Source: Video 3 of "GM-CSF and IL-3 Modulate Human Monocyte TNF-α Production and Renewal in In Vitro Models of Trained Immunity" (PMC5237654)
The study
The authors purify CD14+ monocytes from the blood of healthy donors, prime them with a cytokine (GM-CSF, IL-3 or M-CSF) or LPS for 16-18 h, wash them and rest them in complete medium until day 7, when they can be stimulated with LPS. They ask how priming affects the cells' later state and response.

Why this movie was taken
It is one of four films, one per priming stimulus; this one should be M-CSF. Single panel, one field of a 96-well plate, digital phase contrast, 20x objective, 37°C, 5% CO2. No fluorescent marker: cells appear bright on black. Images were taken every 60 min from day 1 to day 7. No clock or scale bar is seen in the frames supplied; the file has 185 frames, about 51 distinct, so the time per frame is uncertain.

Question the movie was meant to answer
How do the number, shape and coverage of the cells behave over the days after priming?

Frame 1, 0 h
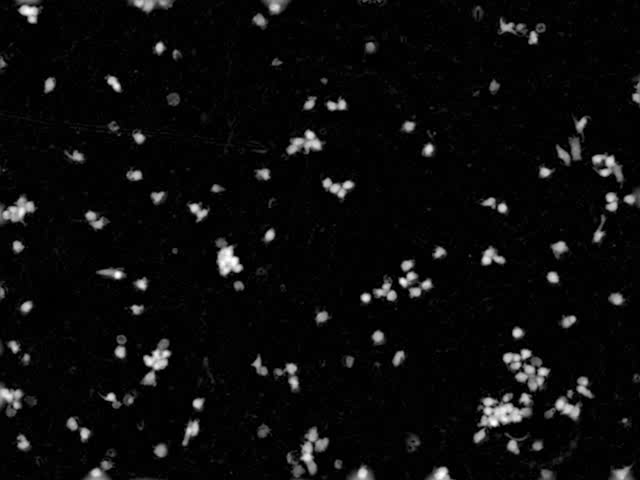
These are human blood monocytes, non-dividing for the most part, which survive outside the body only if something holds off their default apoptosis. M-CSF, the probable priming signal here, does that in other work by binding CSF1R, whose kinase activity drives Akt and ERK survival signalling and a transcriptional programme toward macrophages: larger, flatter, more adherent and more phagocytic cells. Because the cytokine is washed out after 16-18 h, the film asks whether a brief pulse leaves a lasting change, seen as how many cells persist and how far they spread by day 7.

At about day 1 the cells still look like monocytes. Most are small, compact and rounded, and bright because digital phase contrast reports optical thickness, so little of their volume has been flattened onto the plastic. A minority have begun to polarise, with tapered bodies or a single long process, and several carry short protrusions, suggesting attachment and early migration. Many sit in clusters of a few to some twenty cells, which may reflect adhesion between activated monocytes or simply uneven settling. Scattered dim, ring-like bodies are probably dying cells or ghosts, though a single frame cannot prove it. Most of the substrate is uncovered, leaving ample room to spread.

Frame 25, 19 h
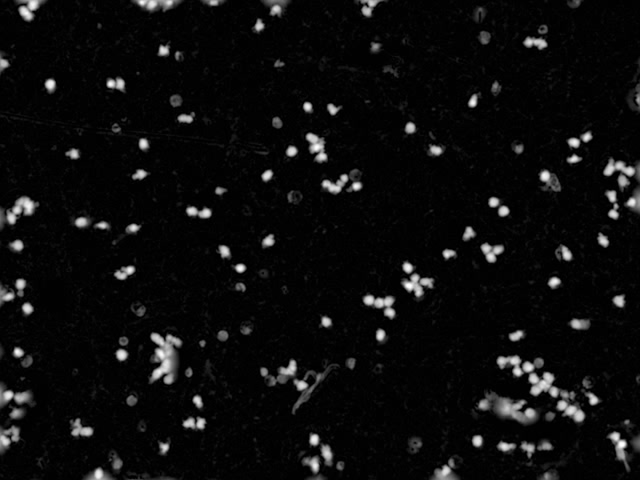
The culture is holding its number while a few cells die in place, and the survivors stay compact, with no lasting macrophage-like spreading so far. Bright cells are about as many at 19 h as at the start, roughly 130–135 in the field, so deaths are scattered rather than a wave of apoptosis. Left of centre, one monocyte dims over the first 10 h and then persists in place as a hollow, granular ring. That strengthens the earlier guess that the ring-like bodies are dead: a ruptured membrane would leak protein and lower optical thickness. Many such ghosts linger uneaten, so clearance by neighbours looks limited.

Spreading is reversible. A round cell beside a ghost in the left half elongates and flattens by 13–16 h, then appears round again at 19 h, suggesting transient actin-driven polarisation without stable adhesion. A long, thin, hooked strand beside the lower-centre group is dimmer and narrower than any cell body nearby; it could be an extreme stretched cell, but a fibre or a shed strand of membrane would look the same.

Clusters are also mobile: one shifts toward its lower neighbour by 16 h and seems to have joined it by 19 h. The blurred, thick masses there and at lower right suggest cells piling up, probably favouring cell–cell over substrate adhesion.

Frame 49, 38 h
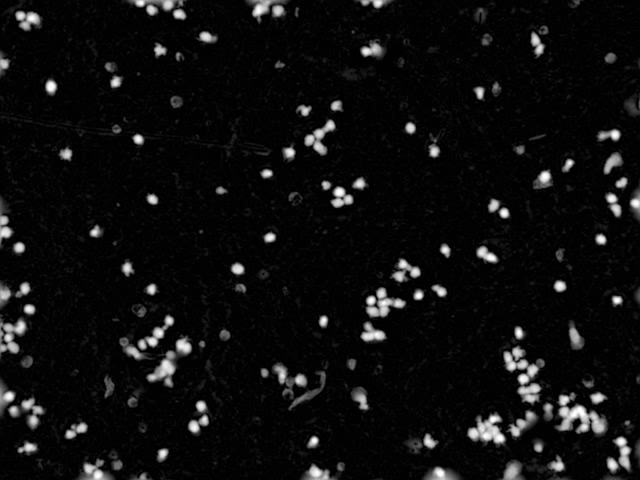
The surviving monocytes are holding their number and reshuffling, and the first clearly migratory cell now appears among them, although most remain compact. To the right of the lower-centre group, a cell is a teardrop at 28 h with its rear split into several parallel strands, then carries one thin tail, and by 36 h has moved several cell diameters with a broad front ahead. Actin protrusion in front with slow release of the rear adhesions would give this form.

Clusters keep exchanging members, which points to weak, reversible adhesion. The lower-right mass resolves into separate cells by 29–32 h, so my earlier reading of stable piling was too strong. The left aggregate also loosens into a chain, while a single cell below the central clusters gains neighbours to form a small group.

One right-hand monocyte stays round until 32 h, then becomes a dim teardrop by 35 h, so flattening is beginning in a second cell; it remains exceptional. The thin strand at lower centre keeps its hooked shape while the cells touching it rearrange, which favours a fibre or membrane remnant over a living cell.

Clearance still looks weak: a cell touching a right-hand ghost through 32 h is gone by 35 h, leaving the ghost uneaten. The stillness after 35 h is a repeated frame, not arrested motility.

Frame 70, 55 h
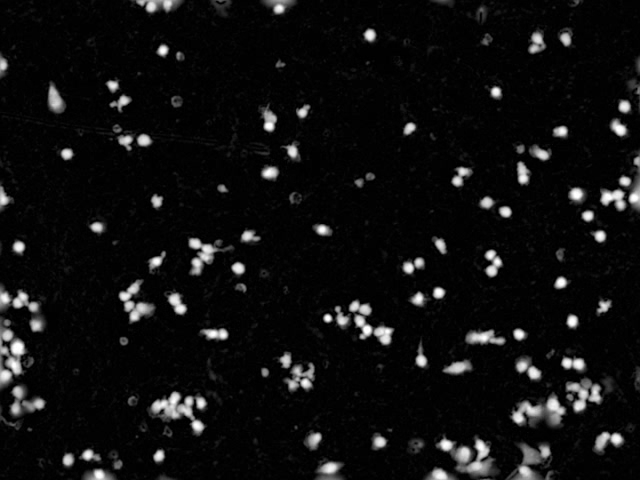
The monocytes are holding their number but becoming more dynamic, with polarised, flattened forms appearing more often, particularly after 50 h. Near the upper left edge, a cell that stayed round through 50 h is a broad teardrop by 53 h and remains so at 55 h, consistent with actin protrusion at one end and a tapering rear.

Flattening is still not a one-way step toward macrophages. The right-hand teardrop narrows at 42–44 h and is probably the compact cell in that area from 50 h. Right of centre, a broad, thin cell at 53 h has given way to a spindle by 55 h. Several wide, dim cells now lie among the lower-right group, so "exceptional" no longer fits there. Residual M-CSF signalling or local cell-derived cues could contribute; the film cannot tell.

Clusters keep breaking and reforming: the compact lower-left rosette at 53 h opens into a chain by 55 h.

Clearance is starting. The migrating cell near lower centre covers a ghost in its path at 40 h; at 44 h it has moved on, carrying a small dim lobe on its side, and the substrate where the ghost had sat is bare. Two ghosts left of centre also vanish after a bright cell comes to lie on them. Uptake is the likeliest reading, though a passing cell could simply have knocked the remnant loose. Other ghosts stay put.

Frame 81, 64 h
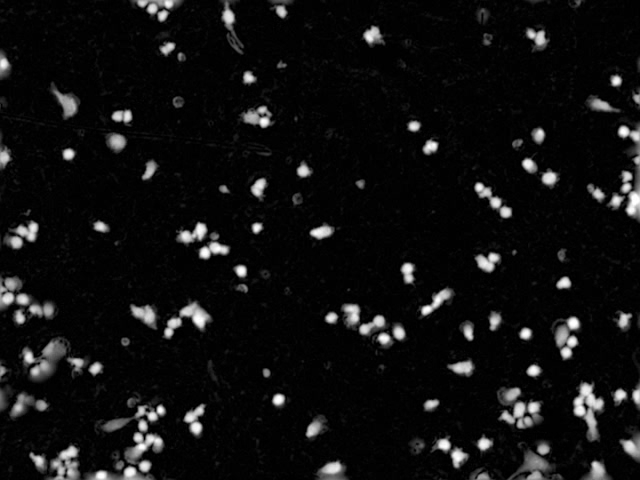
A distinct subset of the monocytes is now becoming larger and flatter, and holding that shape longer, while most cells stay small and compact. The upper-left teardrop has stayed spread since 53 h and is broad and bent by 64 h, and the angular cell at lower right also remains flat. My emphasis on reversible flattening therefore needs tempering: in some cells it now lasts. This fits partial macrophage-like differentiation, with actin spreading and integrin adhesion probably supporting it, though residual M-CSF signalling cannot be shown.

Near the left edge, wide, dim bodies with ruffled margins dwarf their neighbours by 64 h; growth, spreading or overlapping cells could explain them. Beside the lower-left cluster, a fan-shaped cell at 59 h is a long spindle by 64 h, still touching the group. At the top, a teardrop gives way to a compact cell whose thin strands lie where its broad end had been and beyond it. The cell has therefore probably withdrawn its former front and left retraction fibres attached, rather than pulling in its rear.

Numbers look broadly stable. Two ghosts beside that lower-left cluster vanish, but another persists next to the spindle, so uptake remains unproven. The stillness until 58 h is a repeated frame.

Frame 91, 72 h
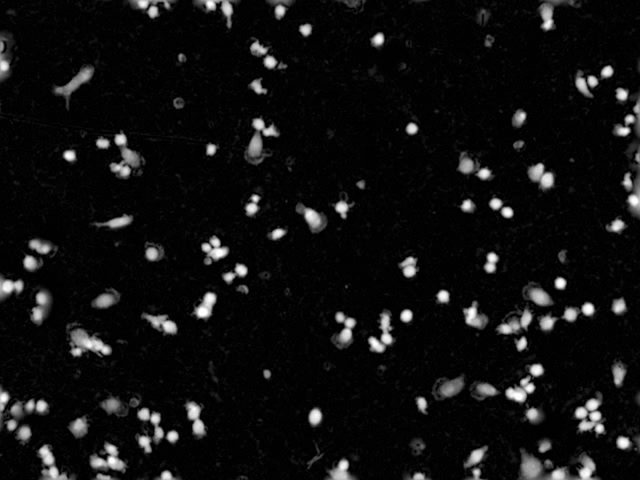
More of the monocytes are becoming large, polarised and apparently motile, so the macrophage-like subset is growing without the whole culture converting. By 72 h, broad, dim bodies with a ruffled crescent along one side are scattered through the centre, lower left and lower right; the crescents are probably actin-driven lamellipodia. The upper-left cell narrows at 68 h, then spreads again into an elongated body with a thin side process. Most neighbours stay small and round, and numbers look broadly stable, so survival and spreading appear separable.

Shape is still plastic: the spindle beside the lower-left cluster detaches by 68 h as a curved teardrop with a ruffled end, and a shorter, ruffled cell lies there at 72 h. The clusters there also loosen.

Cells are now meeting the remnants. Near the centre, a ghost that stood apart through 68 h hangs on the narrow end of a large ruffled cell at 72 h as a separate dim lobe, shifted slightly from its old place; it is touched and probably tugged, but not engulfed. In the left half, another ghost that was an intact ring through 68 h is reduced to a faint sliver by 72 h, with a ruffled group close by. Removal by a neighbour or simple collapse would both fit.

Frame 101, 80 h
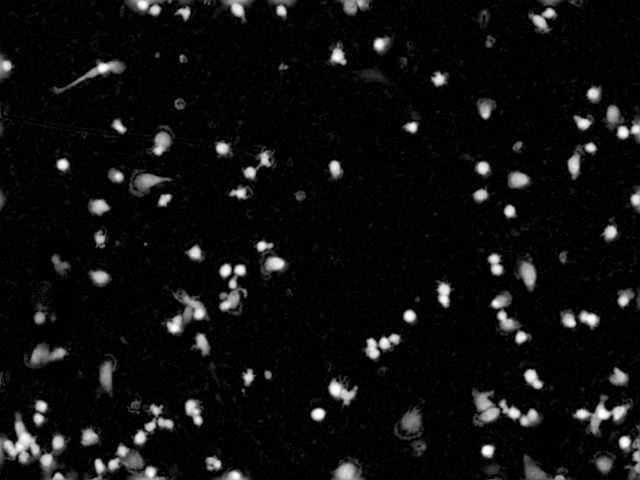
The monocytes are becoming more migratory just as their number falls for the first time: about a sixth fewer bright cells are in the field at 76–80 h than at 72 h, with the largest drop at lower right. Detachment, departure from the field or death could each explain the fall, and the film does not separate them.

The polarised subset is remodelling its shape and position within hours. The upper-left group seen at 72 h has dispersed by 76 h, and by 80 h a large teardrop with a broad ruffled front and tapering rear lies near its former site. That form fits actin-driven protrusion in front and actomyosin-driven retraction behind. The long-lived upper-left cell has lost its side process and drawn out a thin tail; the bright swelling on its shaft could be its own thicker cell body or a small cell touching it. Many compact cells are now angular or spiky, so protrusive activity probably extends beyond the large subset.

The ghost near the centre that hung on a large cell at 72 h stands free again at 76 h, so that contact did not end in uptake. A ruffled cell near the central-left cluster now overlies another ghost, whose rim still shows. The stillness from 76 to 78 h is a repeated frame.

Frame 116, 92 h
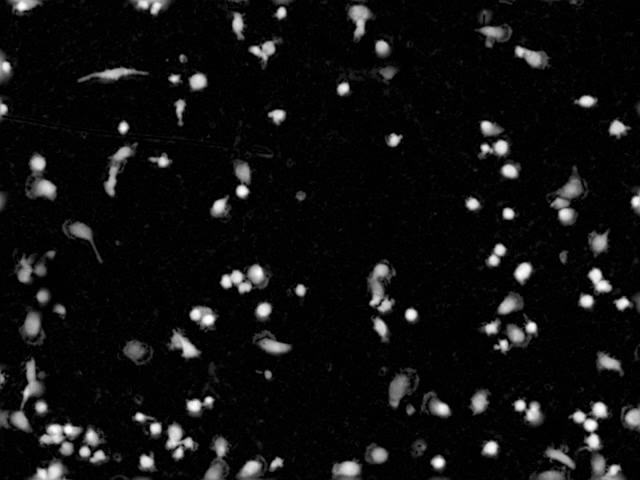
The polarised monocytes are moving, reshaping and apparently clearing remnants, without settling into a spread macrophage layer. Five ghosts that had lain in place since the first day go missing between 80 and 92 h, most of them with a cell at the spot. Right of centre, a ruffled cell presses its front against one at 84 h and the ghost is gone at 88 h. At upper left, another ruffled cell faces a ghost at 84 h and has passed its place by 88 h, leaving a small bright cell there and no ring. Phagocytosis is the likeliest cause, because front-first contact precedes the loss; dislodgement is possible, and other ghosts persist.

On the left, a teardrop cell present from 84 h keeps its ruffled front while its tail lengthens into a thin strand, and by 92 h it has crept toward that front. Actin is probably pushing the front forward while rear adhesions release slowly. Polarity is not fixed: below it, what is probably one cell is a teardrop with a ruffled front through 88 h, then rounded with ruffles around most of its edge at 92 h.

The long-lived upper-left cell stretches, then becomes a spindle tapered at both ends. The bright swelling noted at 80 h was probably a small neighbour, since a round cell sits just off the shaft at 84 h.

Many compact cells remain, numbers hold at their lower level, and most substrate is bare. The central-left cluster disperses and a tight group forms again by 92 h, supporting weak adhesion. The stillness from 84 to 86 h is a repeated frame.

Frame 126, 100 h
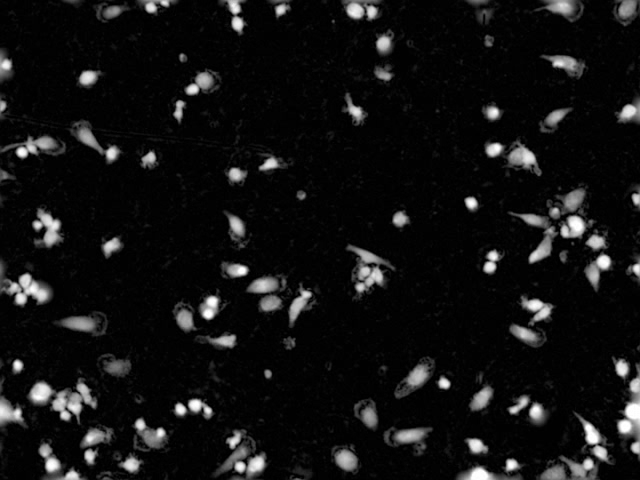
The monocytes have shifted further toward a polarised, migratory state: by 100 h, elongated bodies with ruffled fronts are common through the centre and right, although compact cells remain numerous and numbers look broadly stable. On the left, what is probably one ruffled cell moves about a body length inward and becomes a teardrop, ruffles leading and a tapered tail behind, consistent with actin-driven protrusion and rear contraction. The rounded, fully ruffled cell below it polarises toward the bottom by 96 h, then ruffles on the opposite side by 100 h, so its front can be rebuilt within hours.

The long-lived upper-left spindle shortens by 96 h, and a compact cell lies near there at 100 h. If it is the same cell, even prolonged spreading is reversible, weakening my 64 h view.

Several elongated cells now crowd around a bright, rounded cell at right, bordered by small bodies. Local attraction, perhaps toward a dying cell, or chance contact could explain this; a ghost beside them remains uneaten.

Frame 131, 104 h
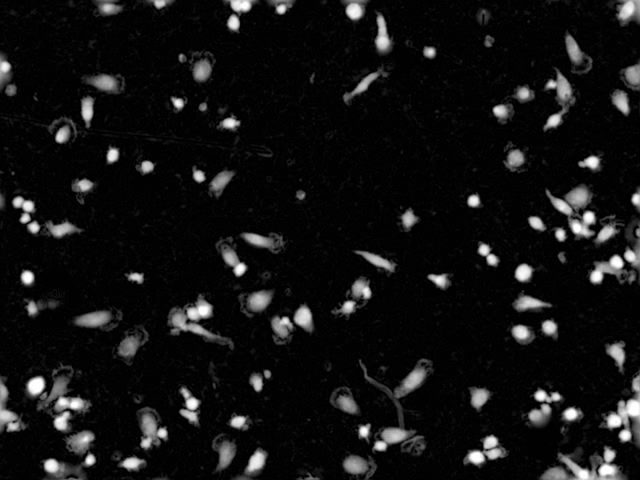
The polarised monocytes are migrating while many compact neighbours hardly move, so motility seems to go with the polarised shape rather than with the whole culture. At lower left, the long teardrop has advanced toward its ruffled front again and kept its polarity. The upper-left teardrop probably also moved frontward, losing contact with a compact cell that stayed put and shortening into a rounded body with a ruffled hood, as expected if actomyosin pulled in its rear.

At lower centre, a cell now carries a strand several body lengths long, while its opposite end lies against the persistent ghost there, with fine processes fanning over it. The strand is probably a tail whose adhesions failed to release, though a separate thin cell touching it is possible.

Both left-hand rosettes have come apart, again fitting weak adhesion. The crowd at right has loosened and the large bright cell is no longer distinct, so my suggestion of attraction to a dying cell gains no support. The ghost there remains uneaten, and numbers look broadly stable.

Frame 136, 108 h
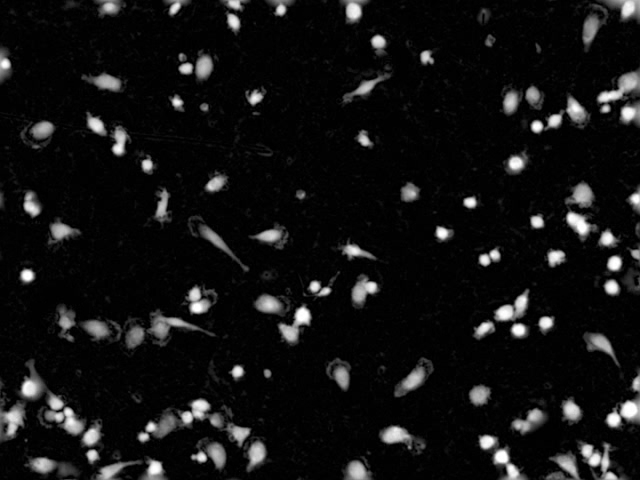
The monocytes are cycling between polarised and rounded states rather than accumulating as spread cells. Left of centre, what is probably the ruffled cell touching a compact neighbour at 104 h has stretched into a long teardrop, its front pushed away from the old contact while its tail stays near it. Actin protrusion probably outpaced release of the rear adhesions. At right, a cell ringed by ruffles contracts into a bright, compact body, and a spindle beside a large cell is gone, consistent with loss of protrusions.

At lower centre, the long strand vanishes while its cell stays against the ghost and barely moves. Tail retraction or departure of a thin neighbour would fit. A nearby ruffled teardrop also stays put, so I tied motility too closely to polarised shape at 104 h.

A lobed cell now occupies a small ghost's place at right, suggesting possible uptake or mere covering; the larger ghost at the right edge remains. Numbers look broadly stable. The stillness until 106 h is a repeated frame.

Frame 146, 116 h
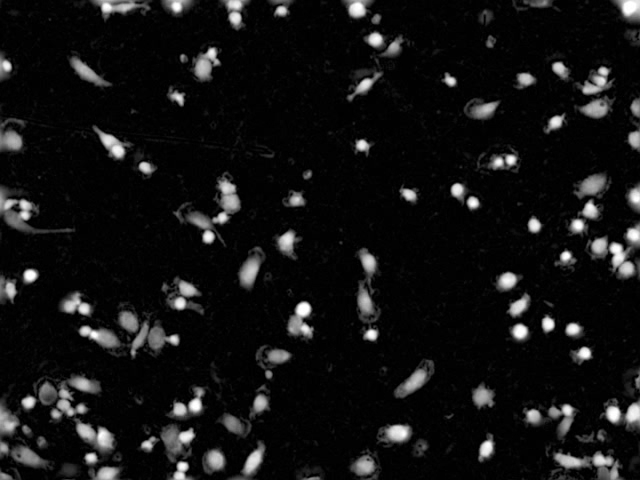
The monocytes keep cycling between protrusion and retraction, and release of the rear now appears to decide how far each polarised cell gets. Left of centre, the long teardrop has pulled its tail in by 112 h while its ruffled front stays near or ahead of its old position, consistent with actomyosin contraction catching up with actin protrusion. Near the left edge, by contrast, a triangular cell's body travels outward while its tail tip barely moves, leaving a long thin strand by 116 h, probably anchored by persistent adhesions. In other work, human monocytes drew out long trailing ends when ROCK was inhibited [PMC4848558], which fits a rear that depends on contraction. The ruffled teardrop at lower centre still does not move.

Ghosts are being lost selectively. The small one at right, in place since the first day, is no longer visible after a lobed and then an elongated cell lay over it, and at upper left a ruffled cell covers another long-fixed ghost at 116 h. At lower centre, however, the cell that had touched the ghost separates and the ring remains, uneaten.

At right, two bright bodies lie inside one ruffled outline; engulfment, overlap or division could explain this. Compact cells remain numerous, total numbers look broadly stable and most substrate stays bare. The stillness from 112 to 114 h is a repeated frame.

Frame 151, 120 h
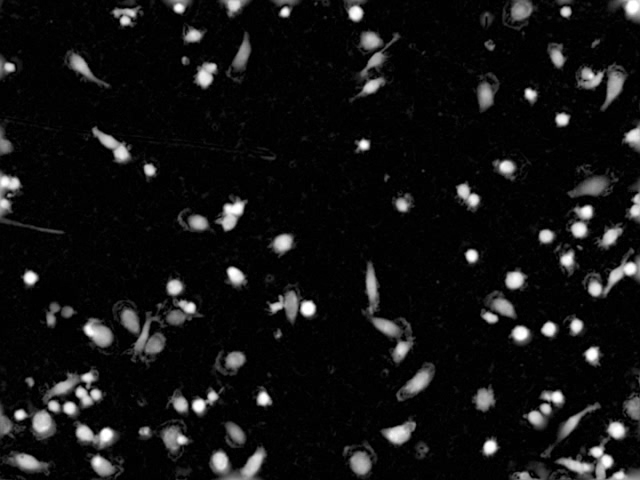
The polarised monocytes are rebuilding their fronts and tails within hours, and more cells join them as elongated forms. At upper right, a cell whose ruffled crescent faced sideways has swung its front toward the top and tapered behind, so its actin front was probably reassembled at a new edge. At lower right, a short body beside a cluster has drawn out into a long spindle, and another spindle now lies in the right-edge group. Left of centre, the long teardrop has lost its tail while its ruffled front stays in place, consistent with actomyosin contraction.

At the left edge, the triangular cell's body has left the field but its tail tip has moved little, strengthening the case for anchored rear adhesions.

At upper left, the ruffled cell that covered a ghost at 116 h has gone and the spot is bare, so it probably engulfed the remnant or carried it off. The paired bodies at right are now one ruffled cell, which favours neither departure, overlap nor engulfment; division has no added support. Several small dim bodies have replaced a compact group at lower left, possibly apoptotic fragments. Compact cells remain numerous, and numbers look broadly stable.

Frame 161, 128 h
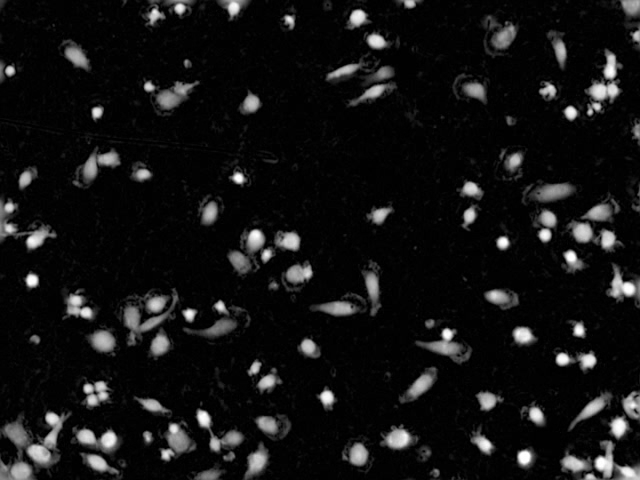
The polarised monocytes keep extending, then retracting their rears, and more ruffled cells now occupy the centre-left. At upper left, a teardrop pushes its front outward by 124 h while its tail tip hardly moves, then becomes a short body ahead of the old tail by 128 h. Actin protrusion probably led, with actomyosin contraction and adhesion release following.

At the left edge, the anchored strand persists until 126 h. By 128 h a ruffled body lies near its former tip, trailing processes toward the edge; the cell may have reversed polarity and returned, or another may have arrived.

Left of centre, ruffled cells line up beside a loosened compact cluster at 124 h and rearrange by 128 h, so contacts remain temporary. The small dim bodies at lower left have given way to bright compact cells, so my apoptotic-fragment suggestion gains no support. The lower-centre ghost remains uneaten, and numbers look broadly stable. The stillness from 124 to 126 h is probably a repeated frame.

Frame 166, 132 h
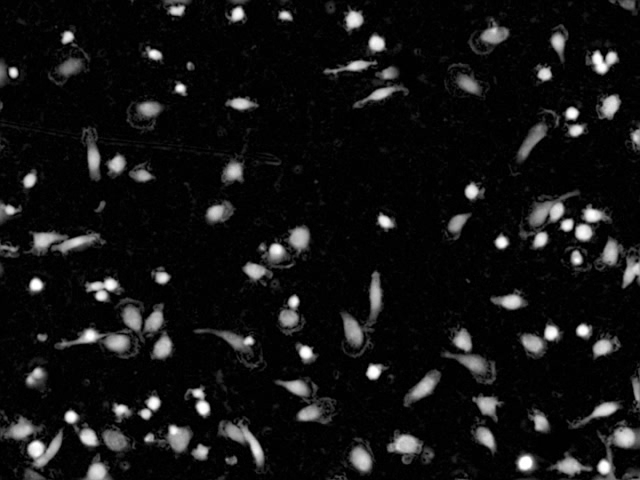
The polarised monocytes are rebuilding their fronts in new directions, some while touching neighbours. Left of centre, the long teardrop's ruffled front swings from one side of its path to the other and the body advances, yet the tail tip shifts little, so actin protrusion is again outpacing rear release. A compact cell now lies over its body, probably the one touching it at 128 h; this shows overlap, not uptake.

Near the centre, a teardrop whose front faced a spindle has turned that front away, toward the bottom. Contact inhibition of locomotion could explain this, but random repolarisation would too. At upper right, what is probably the ruffle-ringed cell has become a long body with one ruffled end, while at upper left two cells now have ruffles around most of their edges, so polarity is being gained and lost in parallel.

The lower-left rosette of four has dispersed. The lower-centre ghost now touches a ruffled cell but remains distinct, so uptake is unproven. Numbers look broadly stable.

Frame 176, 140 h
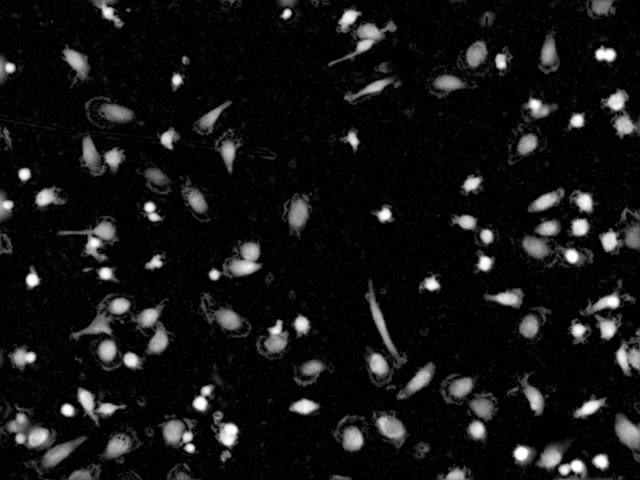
The monocytes are shifting from long teardrops toward rounder, broadly ruffled cells, so adhesion is probably spreading around more of the edge. Lone cells now cover about two and a half times the area they did on the first day. By 140 h more cells carry a thin skirt around a thick centre, notably in the lower-left group, where tapered cells round up by 136 h. Left of centre, the long teardrop shortens its tail by 136 h and becomes a tailless oval by 140 h, so its rear finally released, probably through actomyosin contraction. The compact cell over it emerges intact, confirming overlap rather than uptake.

Elongation continues in parallel: near the centre, a spindle's upper tip stays almost fixed while its ruffled lower end extends beside a neighbour, consistent with protrusion against an anchored rear.

The lower-centre ghost is left behind as its ruffled neighbour moves away, again arguing against uptake there. Compact cells remain numerous, total numbers look broadly stable, and much substrate stays bare, so spreading is wider but still partial. The stillness until 134 h is a repeated frame.

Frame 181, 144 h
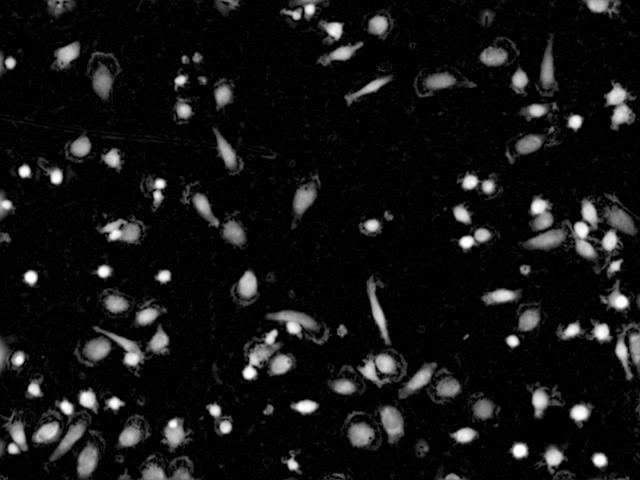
The polarised monocytes remain plastic to the end of the rest period, about day 7, and the culture is a mixed, partly spread population rather than a uniform macrophage layer. Near the centre, the spindle shortens and swaps ends: its ruffles are now at the upper tip, while the lower end tapers. I called the upper end an anchored rear, but it was evidently not a fixed one, and actin protrusion has probably restarted there. At upper right, a teardrop's front advances while its tail tip stays almost in place, so rear release still lags.

Rounding goes two ways. Some cells keep broad skirts, but two tapered cells at lower left contract into compact, spiky bodies, probably by losing adhesion.

New small, dim bodies at upper left and a new ring at right may mark scattered deaths, though drifting remnants would look alike. The lower-centre ghost remains uneaten, one of only about five fixed remnants still left of some two dozen present on the first day. Numbers look broadly stable, and much substrate is bare.

